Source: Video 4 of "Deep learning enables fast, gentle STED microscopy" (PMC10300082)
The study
STED microscopy gives super-resolution images, but its strong light can bleach dyes and harm cells. The authors record with very short pixel dwell times, which gives noisy images, and test whether a neural network (UNet-RCAN) can restore them. For live mitochondria the network was trained on slow STED images (90 µs per pixel) paired with copies of them made artificially noisy.

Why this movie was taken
It is a live-cell test of the network, with deconvolution as a further step. Living, untreated COS-7 cells (monkey kidney line) were stained with PK Mito Orange, used to label mitochondrial cristae (grey), and imaged at room temperature. The three panels show the same field: left, raw STED at 1 µs per pixel; middle, UNet-RCAN output; right, UNet-RCAN output plus deconvolution. The printed clock runs from 0 to 196 s, about 2 s per distinct frame; some movie frames are repeats. Scale bar 2 µm.

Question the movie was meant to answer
How do mitochondria and their cristae look and behave over time in fast STED recordings, and how do the raw, restored and deconvolved versions compare?

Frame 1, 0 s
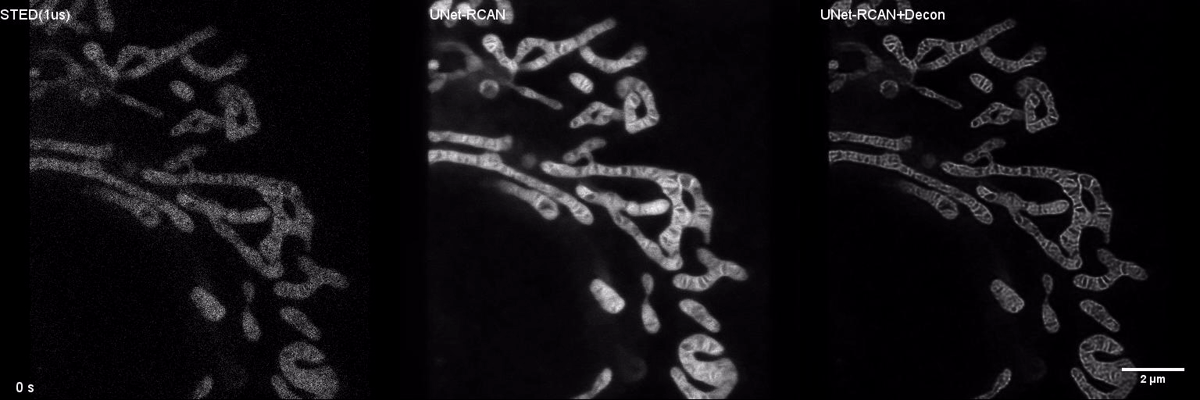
These COS-7 mitochondria are tubes bounded by two membranes. The inner membrane folds into cristae, which hold the respiratory chain and ATP synthase. PK Mito Orange marks that folded membrane, so bright bars across a tubule report cristae and the dark gaps between them report matrix. From other work, the MICOS complex, OPA1 and ATP synthase dimers shape cristae, mitofusins and OPA1 fuse mitochondria, DRP1 divides them, often at ER contacts, and motors move them along microtubules. The recording asks whether this remodelling, which can take only seconds, can be followed with a light dose low enough to spare the organelles.

At the start the population is mixed: a branched, looped network lies beside short separate mitochondria, and long tubules curve around a dark region that is probably the nucleus. Many tubules carry ladder-like transverse cristae, with wider crista-poor gaps that may hold nucleoids. The mitochondria look neither generally swollen nor wholly fragmented, which suggests reasonable health. One small mitochondrion is pinched into two lobes joined by a thin neck, a candidate for division, though a neck alone could also relax or be a stretched tubule. The raw signal supports the outlines, but individual cristae are mostly legible only after restoration, so the finest folds are partly network inference.

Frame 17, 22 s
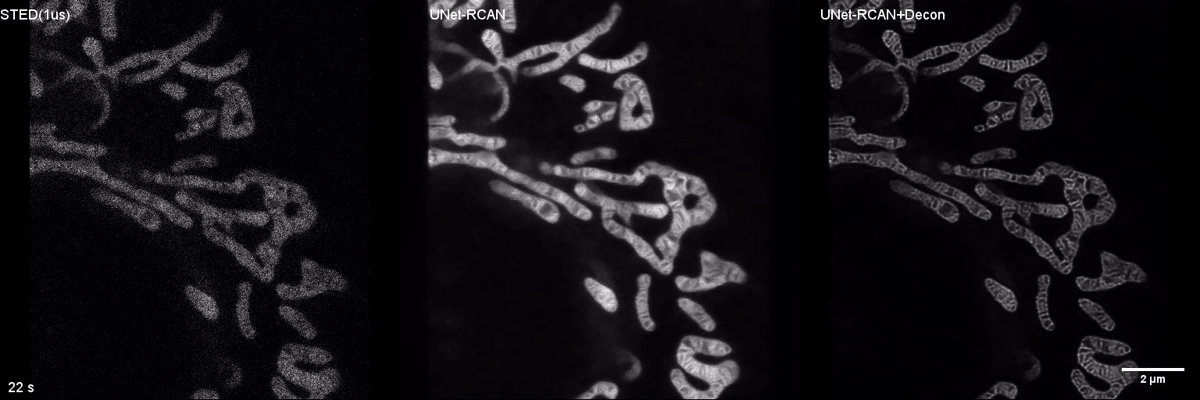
The mitochondria remodel within seconds while the population as a whole keeps its tubular form. The two-lobed mitochondrion I flagged as a division candidate does not divide: its neck, dimmest at 0–4 s, widens to roughly 0.3 µm by 14 s, leaving an even rod with transverse cristae by 16–18 s. Membrane tension may have eased, or a DRP1 ring failed to complete. Because the dye marks the inner membrane, this could also be a transient pinch of the inner compartment alone, known from neurons (PMC5472732), or even two touching rods that fused.

Elsewhere, a short mitochondrion loses its thin stalk to the network's upper arm: at 2 s the stalk remains as a stub on the arm, and by 4 s it has been drawn in. That fits fission or a broken tether at the short mitochondrion's end, which touches the arm again at 6–8 s and then parts from it. The network draws in a free arm as its loop rounds up, and a small looped mitochondrion opens into narrowly joined or separate lobes. The upper arm's tip develops a beaded constriction by 18 s, a new candidate for division. A thin tubule shortens, then curls into an arc, probably through motor pulling or membrane tension.

Ladder-like cristae persist throughout, without general swelling. Raw outlines support the larger shape changes, but fine links could lie out of focus or be altered by restoration.

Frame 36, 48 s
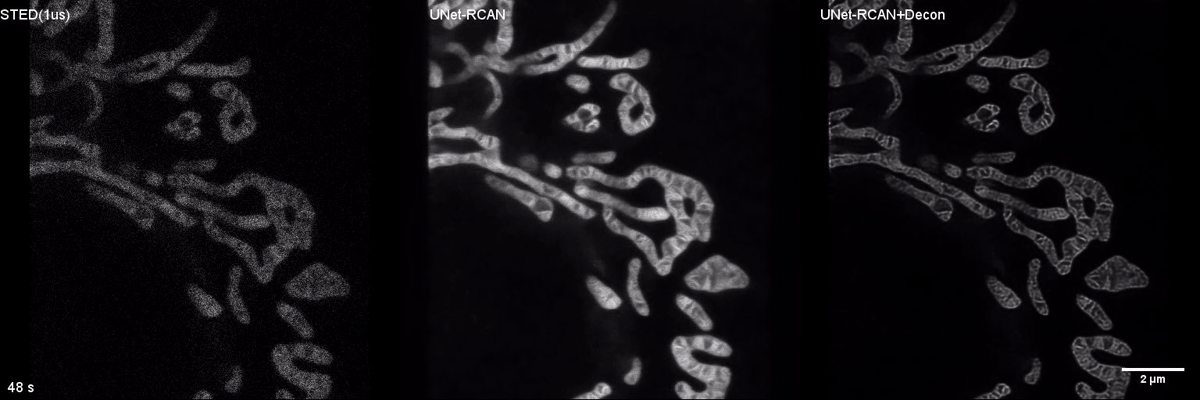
The beaded tip I flagged appears to complete division in steps: a narrow gap opens at the end of the network's upper arm by 24–26 s, the small body almost touches its parent again at 28–30 s, and a wide gap separates them from 32–36 s, even when the body later drifts back nearby. It occupies the arm's former tip, as a severed daughter should. DRP1-driven scission fits this speed, though the body also brightens as if rising into focus, so a thin link out of plane or a separate neighbour cannot be excluded. In other work, fission near a tip often yields small daughters destined for degradation; this one's fate is unknown.

The network's lower limb keeps its contact with the flank of the straight rod. A small side loop at that junction, clear at about 38–42 s, breaks up by 46 s and leaves a simple T-shaped meeting, with no dark gap at 48 s. A strand may have been severed, retracted or left the focal plane; whether limb and rod share a matrix or only touch is not visible.

Below the network, a notched mitochondrion fills into a broad triangular plate between about 36 and 44 s, probably by its arms merging or flattening, with cristae still crossing it. The folded mitochondrion beneath opens into an S, while the small lobed one draws back into a compact ring. Remodelling thus remains local and goes both ways, without general fragmentation.

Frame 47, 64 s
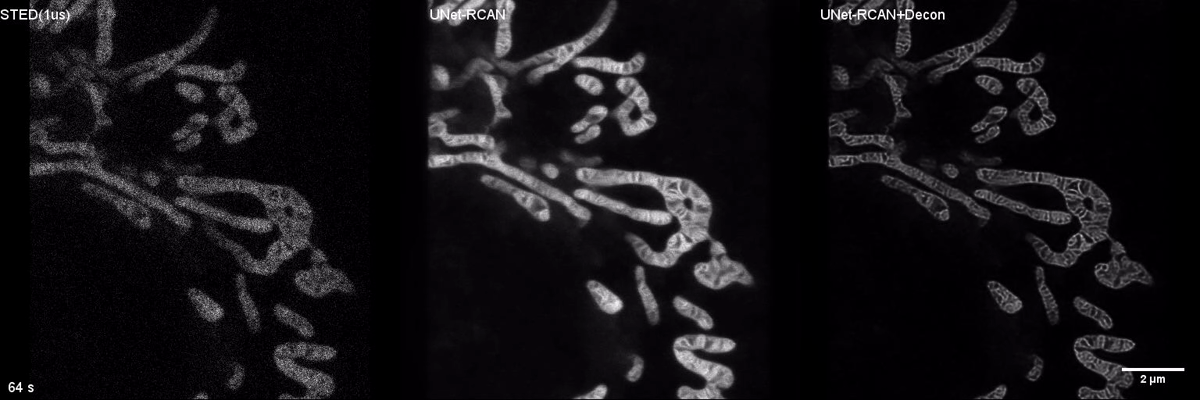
The network and the neighbouring triangular plate have come into contact. By 56 s the plate extends a point to within a thin gap of the network's outer corner, which sharpens toward it; at 58 s the two meet, and no clear gap reappears through 64 s. A small knob on a narrow neck now forms the bridge, and the plate has become lobed. Motor-linked or ER-linked pulling could bring them together, and this could precede mitofusin-driven fusion, but the join stays a narrow point, and contact alone does not show that the matrices have joined.

The compact ring resolves into two parallel rods by 56 s, which stay side by side. Either the ring divided, or it was always two closely apposed mitochondria. The network's upper arm loses its kink and straightens between 60 and 64 s, suggesting longitudinal tension. Its lower limb stays against the straight rod until about 62 s, then appears shorter, but the end dims first, as does a nearby short rod, so movement out of focus may explain both. The separated tip body remains distinct, supporting division, and cristae persist throughout.

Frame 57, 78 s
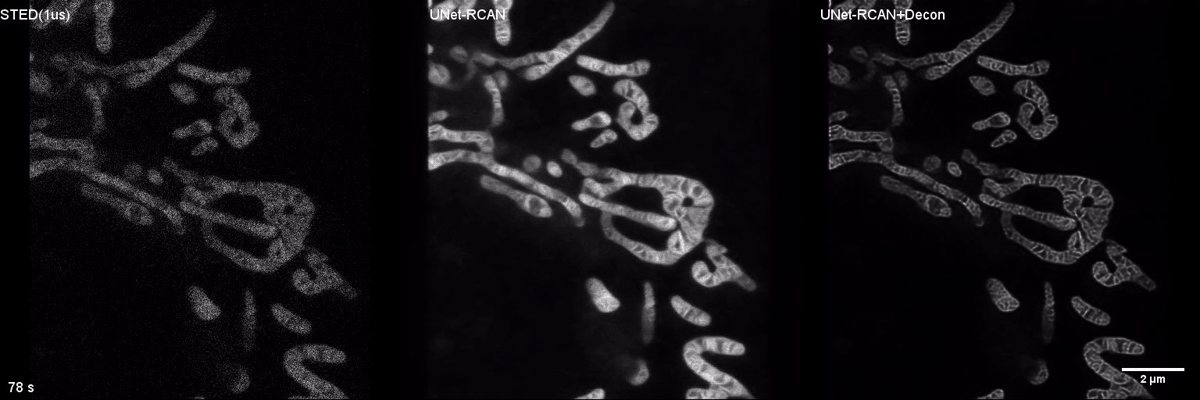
The network is extending its lower limb back around the straight rod, so the shortening I noted at 64 s was not lasting loss. A faint tip appears at 66 s and by 78 s arcs up to the rod's flank. Motor-driven extension or a return into the focal plane would explain this; the tip's dimness suggests at least some of the latter. The upper arm, straight at 64 s, buckles by 74 s, and its end folds down onto the rod while a dim tubule meets it from above. These contacts could allow fusion, but simple overlap remains possible.

The triangular plate opens into a hooked tubule, so it was probably at least partly a folded tubule. Its knobbed end stays at the network's outer corner throughout, a point contact now about 20 s old that neither widens nor lets go, as tethering without completed fusion would look. The paired rods drift apart, confirming two bodies, and the neighbouring looped mitochondrion unwinds to reveal a rounded free end. Cristae in the network's broad region form arcs and a ring, while one short mitochondrion keeps a crista-poor bulb: local inner-membrane rearrangement, without general swelling.

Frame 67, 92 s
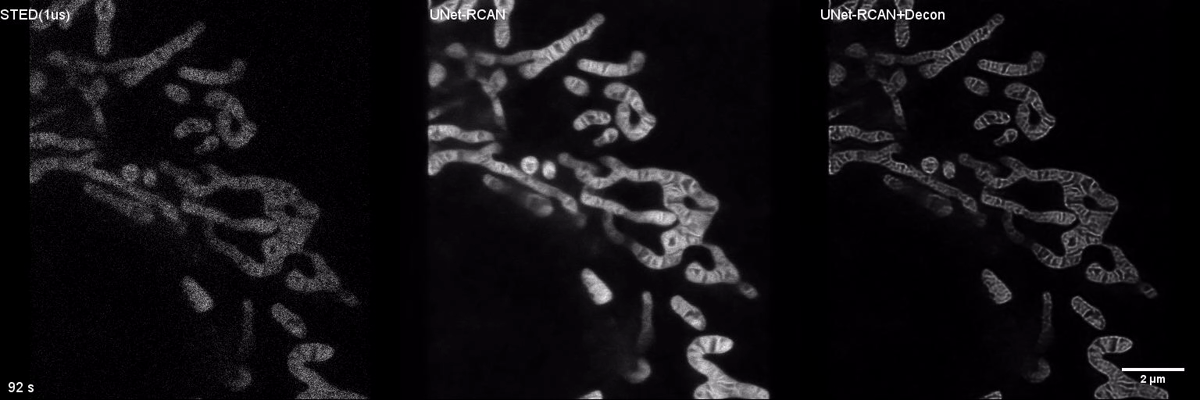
The network is rewiring at both ends. The dim tubule and the folded upper arm enclose a small loop at 80–82 s. By 84 s the loop's upper side opens, leaving a stub on the arm while the tubule's end stays against the folded branch. This fits a connection exchanged by fusion and fission, though sliding of overlapping tubules could look similar. The lower limb's extended tip dims and loses its clear link by 88 s; a neighbouring mitochondrion fades too, so loss of focus is as plausible as division.

The network's rounded outer edge becomes angular, its pore narrows, and many arc-like cristae look straighter, suggesting that tension is stretching its broad region. The hooked tubule remains tethered at the same corner: its knobbed end fades to a thin, dim cap at 80–82 s, then the arm draws out again and by 92 s arches to the corner. The contact has lasted over 30 s, which strengthens the case for tethering, but shared matrix remains unproven. The hook's opposite end narrows to a beaded tip by 82 s, a possible division site.

The mitochondrion with the crista-poor bulb pinches into lobes at 82 s, then evens into a curved rod with cristae: another reversible constriction.

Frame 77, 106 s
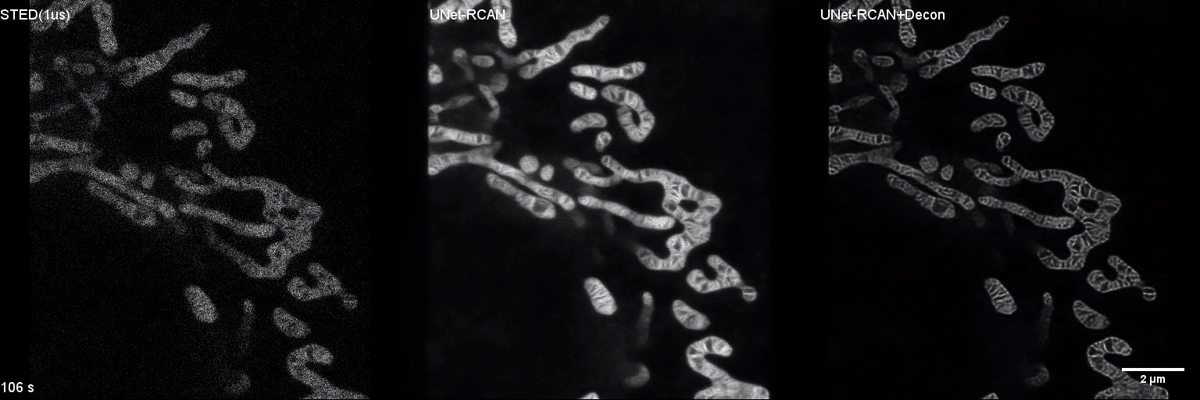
The hooked tubule lets go of the network after more than 30 s of point contact: the gap at the network's corner is open by 94 s, and the hook then relaxes into a V that stays apart. Even a long contact did not commit the two to stable fusion, although a brief "kiss-and-run" exchange, known from other work, cannot be excluded. The hook's beaded tip rounds into a knob whose neck almost vanishes at 98–100 s, then shows as a thin link again from 102 s. This arrested or out-of-focus constriction has not yet divided.

The network's lower limb reappears as one continuous tubule at 94 s, then fades again from its tip. The link I saw lost at 88 s was therefore probably out of focus, not divided. Meanwhile a mitochondrion beside the long tubule brightens, so the organelles are probably moving in depth locally.

The stub on the upper arm lengthens into a distinct branch from about 98 s, through extension or tilting into focus. In the network's broad region, the pore widens and cristae frame darker matrix compartments, so the inner membrane keeps rearranging without general swelling.

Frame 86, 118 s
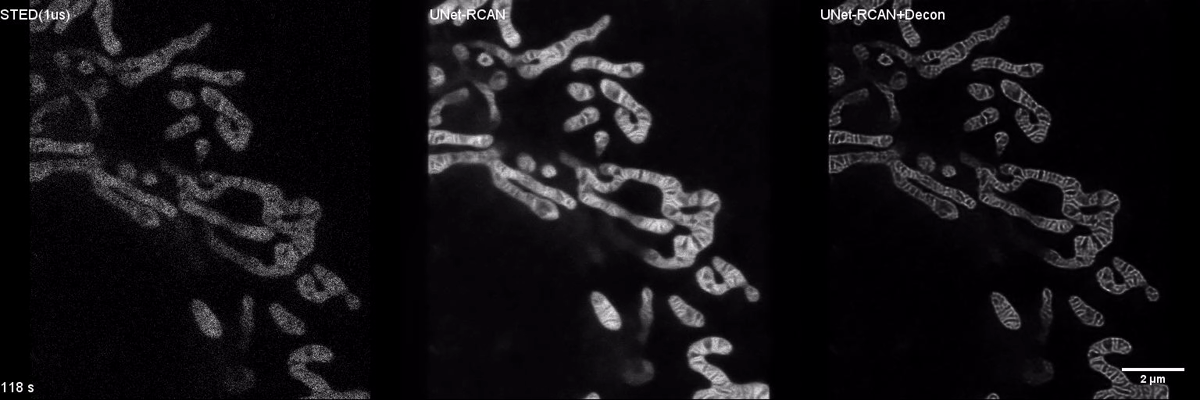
The network appears to close its large loop. Around 110 s the straight rod's near end extends upward toward the branch below the upper arm, and by 118 s the two meet with almost no dark gap. This is a strong fusion candidate, but the hook's earlier release shows that contact can be temporary, and matrix continuity cannot be seen. The stub on the upper arm shortens and curls against that same branch, enclosing a small hole by 114 s that looks partly open again at 118 s.

The broad region's pore flattens into a slit from 112 s, probably as its sides are pulled or relax together. Its lower corner points toward the hooked tubule at 110–112 s, then withdraws without touching it.

The lower limb again becomes continuous at 110–112 s before its tip fades, further favouring movement in depth over division. Cristae remain well ordered in most tubules, so outer shape changes without evident inner-membrane collapse.

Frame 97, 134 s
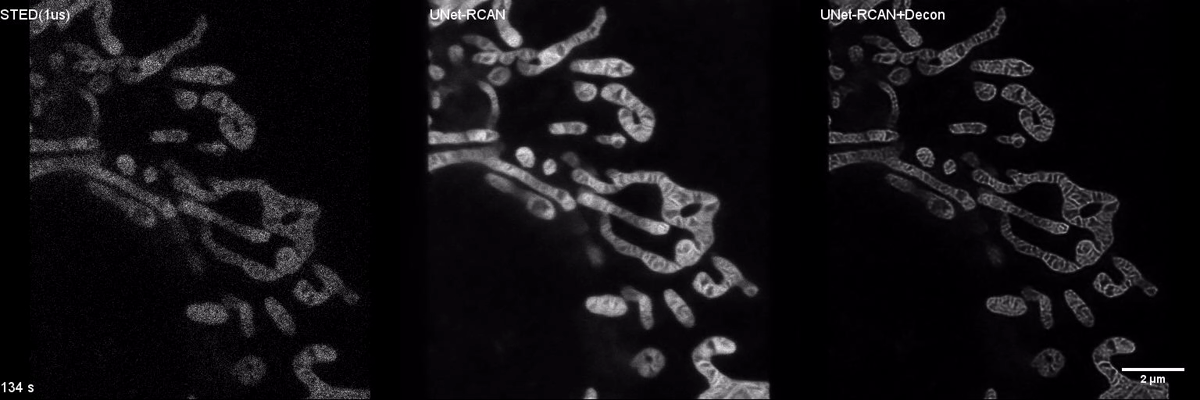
The network's rod lets go again: a narrow dark gap separates its near end from the branch by 124 s and remains at 134 s. The 118 s contact was therefore probably not a completed fusion, although a brief exchange cannot be excluded.

The broad region is reshaping. Its upper notch fills between about 120 and 126 s, and the slit rounds into an oval pore that widens by 134 s, with cristae running across the surrounding walls. Lobes merging or flattening against each other, then tension on the corners, could produce this; fusion is possible but unproven.

The lower limb fades at 124–126 s, then returns from 128 s as an unbroken, crista-bearing arc reaching the rod's flank. That strongly supports movement in depth over division.

Below, an oval mitochondrion swings through a triangular form to lie crosswise by 130 s, while its thin neighbour bends toward it, probably through local pulling by motors or ER contacts. A dim crescent-shaped mitochondrion farther down resolves into a ring around a small central hole from about 122 s. In other work, donut-shaped mitochondria accompany stress (PMC12377718), but a single dim ring, perhaps a curled or cup-shaped body tilting into focus, does not show it here. Cristae remain ordered in the tubules.

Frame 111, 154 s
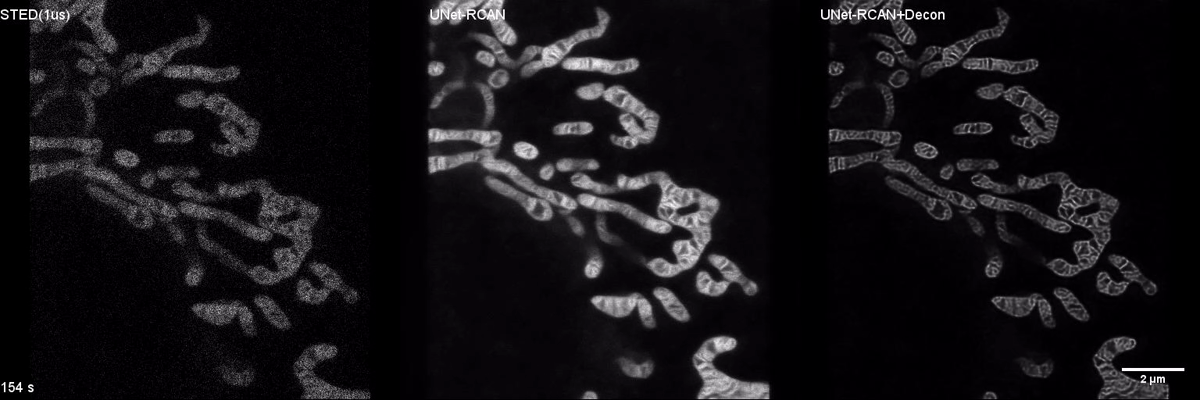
Several mitochondria are making contact, giving new fusion candidates rather than proven fusions. The round body beside the curled mitochondrion elongates toward its upper end, touches by 144 s, shows a narrow gap at 146–150 s, then touches again as a teardrop at 154 s. The curl's inner end closes against its own wall, then opens. The small lobed mitochondrion joins the curl's lower bend at 138 s, releases by 140 s, and looks joined again by 154 s. Tethering through mitofusins could produce such repeated contact, but overlap would look the same. The thin neighbour's bent end lies across the oval mitochondrion, which tapers and abuts it.

A short rod above stretches and narrows steadily toward the branched tubule, keeping its transverse cristae, which suggests pulling along its length. The dim ring below opens back into a crescent by 154 s, so its closure was temporary or only in view for part of its depth.

The dim tubule moves off the network's upper arm and straightens into a separate rod, weakening my suggestion of an exchanged connection there. Another tubule brightens beneath the long one as the network's lower limb fades, again probably depth movement. The network's rounded lower corner becomes lobed, with cristae framing darker compartments.

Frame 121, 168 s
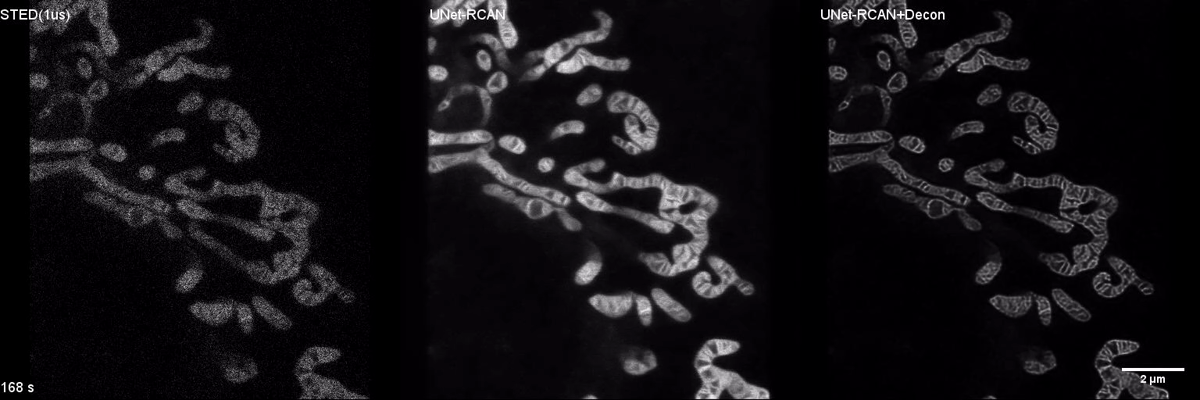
The dim tubule that had left the network's upper arm returns and gives the strongest fusion candidate so far. Its near end meets the arm's tip at 156 s, and by 166–168 s the two form one smooth hairpin with no visible gap. The join has lasted about 12 s and keeps its continuity while the bend changes shape, which favours mitofusin- and OPA1-driven fusion over chance overlap, though matrix mixing is unseen. At 158 s the small body shed earlier from this arm is drawn out toward its parent's tip and touches it, then rounds up apart by 160–162 s: a second contact that does not hold.

The teardrop body leaves the curled mitochondrion by 156 s and rounds up. The oval mitochondrion and its thin neighbour part along their flanks, but the neighbour's dim bent end still bridges them, so they have not clearly separated. The small lobed mitochondrion stays against the curl. Beneath the long tubule, a crista-poor bulb gains a thin apparent link to a short rod by 168 s.

The network's straight rod thins along its middle, and the upper straight tubule kinks, its inner end thickening against its neighbour, probably under local pulling. The lower limb repeatedly appears, then disappears, again fitting depth movement. Cristae remain ordered.

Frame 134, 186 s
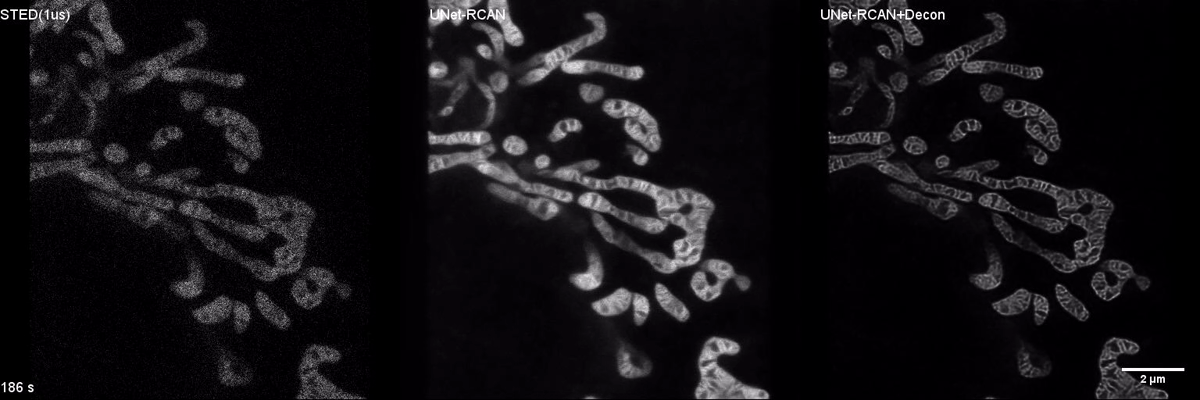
The hairpin I called the strongest fusion candidate does not hold. By 172–176 s the upper arm's dim end runs on past the bend, while the other tubule lies along its flank. They were probably overlapping or transiently tethered; a three-way junction made by fusion would look similar, so my claim was too strong.

The network's straight rod instead meets the long tubule end to end: the gap between them closes at 180–184 s, the tips drawn out toward each other, then reopens by 186 s. The curled mitochondrion also loses a partner: the small lobed body, which looked joined to its lower bend until about 176 s, is separate by 180 s and stays so. Both fit released tethering or a brief exchange. Nearby, a short rod bends and by 186 s shows crista-poor compartments between dense bars, suggesting local crista regrouping.

The kinked upper tubule straightens by 170 s, as expected if a local pull relaxed. The hooked mitochondrion below the network curls until its two free ends touch at 172–174 s, closing a ring, but they part again by 178 s; its narrow-necked knob persists. The bulb's thin partner fades intermittently, so their link remains uncertain, while the network's lower limb returns as a continuous tubule. Cristae stay ordered without general fragmentation.

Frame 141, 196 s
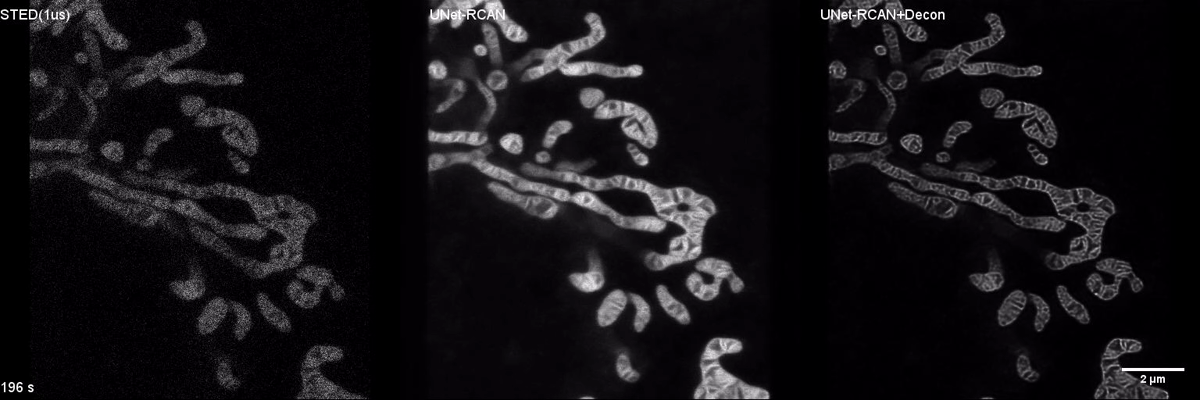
The recording ends with a repeated contact: the network's straight rod and the long tubule meet end to end for a second time. After their release at 186 s a dark gap separates them through 192 s, narrows at 194 s and is no longer visible at 196 s. In other work, tip-to-tip contact is a common geometry for mitofusin-driven fusion, but the same pair has already met and parted once, so a return of the tips to a shared tether is as likely, and the recording stops too soon to tell.

The tubule lying along the network's upper arm fades while the arm stays continuous, favouring overlap or transient tethering over a stable three-way junction. The hook's small knob looks cut off at 192 s but touches again at 194 s and regains a neck by 196 s, so its long constriction still has not produced lasting division. The curled mitochondrion touches the round body again by 194–196 s, while the small lobed body becomes a short, crista-bearing rod that stays separate. The lower limb fades from its far end, again fitting depth movement.

Over 196 s, contacts and shapes change within seconds, yet ladder-like cristae persist without general swelling or fragmentation, suggesting these mitochondria tolerated the imaging. Their finest folds still depend on restoration.

